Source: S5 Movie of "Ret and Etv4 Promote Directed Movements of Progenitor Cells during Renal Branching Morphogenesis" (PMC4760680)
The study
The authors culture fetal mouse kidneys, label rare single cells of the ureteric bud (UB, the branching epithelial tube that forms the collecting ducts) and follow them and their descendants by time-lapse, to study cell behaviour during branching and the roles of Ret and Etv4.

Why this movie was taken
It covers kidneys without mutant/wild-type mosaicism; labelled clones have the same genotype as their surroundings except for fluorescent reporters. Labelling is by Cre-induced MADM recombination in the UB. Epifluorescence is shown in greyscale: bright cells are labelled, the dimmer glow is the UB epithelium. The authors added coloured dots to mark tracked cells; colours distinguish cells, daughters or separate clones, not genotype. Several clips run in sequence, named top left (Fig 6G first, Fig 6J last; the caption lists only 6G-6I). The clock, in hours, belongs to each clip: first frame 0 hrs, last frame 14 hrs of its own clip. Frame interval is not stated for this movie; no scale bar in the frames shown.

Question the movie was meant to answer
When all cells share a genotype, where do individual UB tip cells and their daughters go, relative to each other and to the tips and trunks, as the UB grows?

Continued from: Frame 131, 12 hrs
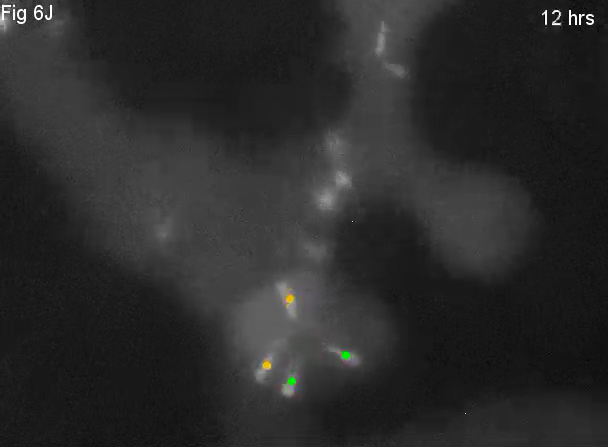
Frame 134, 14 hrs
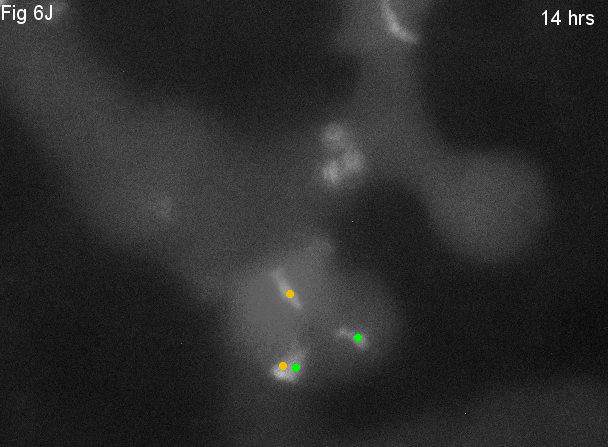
The ureteric bud ampulla mixes its two clones further. Between 12 and 13 hrs one daughter of each draws up to the other, and they still touch or overlap at 14 hrs, while their sisters stay far across the tip. Sister gaps, by contrast, hardly change in one clone and widen slightly in the other. Neighbour exchange or inward bending of the wall could bring these non-sisters together, though cells at different depths might only appear to touch.

No tracked cell divides. The other two remain elongated, one with a bent inner process, consistent with columnar cells still facing a lumen. The trailing unmarked cells bunch up and fall farther behind the ampulla, probably as the new stalk lengthens.

The movie ends with all four descendants in this tip. Across its clips, same-genotype sisters stay together, spread within a tip, or part at a bifurcation, with some left behind near trunk. Position, division and growth could account for this without Ret or Etv4 differences.

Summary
The ureteric bud grows by swelling its tips into ampullae, splitting them, and drawing out stalks behind. Tip cells proliferate and exchange neighbours, so descendants are shared among new tips, forks and stalks.

In 6G, the ampulla becomes bilobed by 11 hrs and two branches separate by 28 hrs. Two initial marks become six: five in or at the rear of one ampulla and one in its stalk. Two other clones remain at the fork and the second branch's base.

In 6H, a tip bifurcates by 8 hrs. Both tracked cells divide around 14-15 hrs, and rebranching by 26 hrs carries one sister pair into a lobe and leaves the other at the stalk junction.

In 6I, one cell probably divides by 1 hr. Its daughters part across a bifurcation by 11-15 hrs, then each divides, by 16 and 20 hrs.

In 6J, two cells divide by 4 and 5 hrs, and their four daughters spread and mix within one tip by 14 hrs.

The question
The movie answers partly. With matched genotypes, daughters follow no single route: they stay adjacent (6H, 18-26 hrs), spread within one tip and mix with another clone (6J, 5-14 hrs), or separate between an advancing lobe and the fork (6I, 11-23 hrs). One clone can occupy both tip and stalk (6G, 28-30 hrs). At the clips' ends, about 13 of the 22 tracked cells lie in or at the rear of tips and the rest at forks, branch bases or in a stalk, so leaving the tip does not require a genotype difference between neighbours. The few clones, blur and short follow-up prevent estimating frequencies or confirming trunk fate. Without mosaics here, the movie cannot test what Ret or Etv4 does.

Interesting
1. Starting order did not predict fate. In 6H, the more trunkward cell's descendants ended farther from the trunk, the order crossing over around 20 hrs (20-26 hrs). Tip position may be fluid before bifurcation. The reversal is clear, its cause uncertain. Tracking all cell outlines in 3D would separate neighbour exchange from stretching or turning of the ampulla.

2. Nearby divisions sometimes clustered: both tracked cells and an unmarked neighbour divided around 13-15 hrs in 6H, and two tracked cells and probably an unmarked one by 4-5 hrs in 6J. Local growth signals could align cell cycles, but chance is plausible, since the 6I daughters divided about four hours apart. Confidence is low. A FUCCI cell-cycle reporter, with divisions tested against random timing, would decide.

3. Sisters can part within about an hour of division. In 6J, one pair was adjacent when first seen at 4 hrs, but its gap nearly tripled by 5 hrs; the other was already several cell widths apart when first seen at 5 hrs, and by 14 hrs both gaps were alike. Yet the 6H sisters and the second-generation 6I sisters stayed close. Luminal release and reinsertion, known in this epithelium (PMC12699178), could explain the rapid parting. The contrast between clips is clear, the mechanism inferred, and hourly frames miss the division itself. Confocal imaging of membranes and lumen every few minutes, relating division orientation and basal-process inheritance to landing site, would test it.

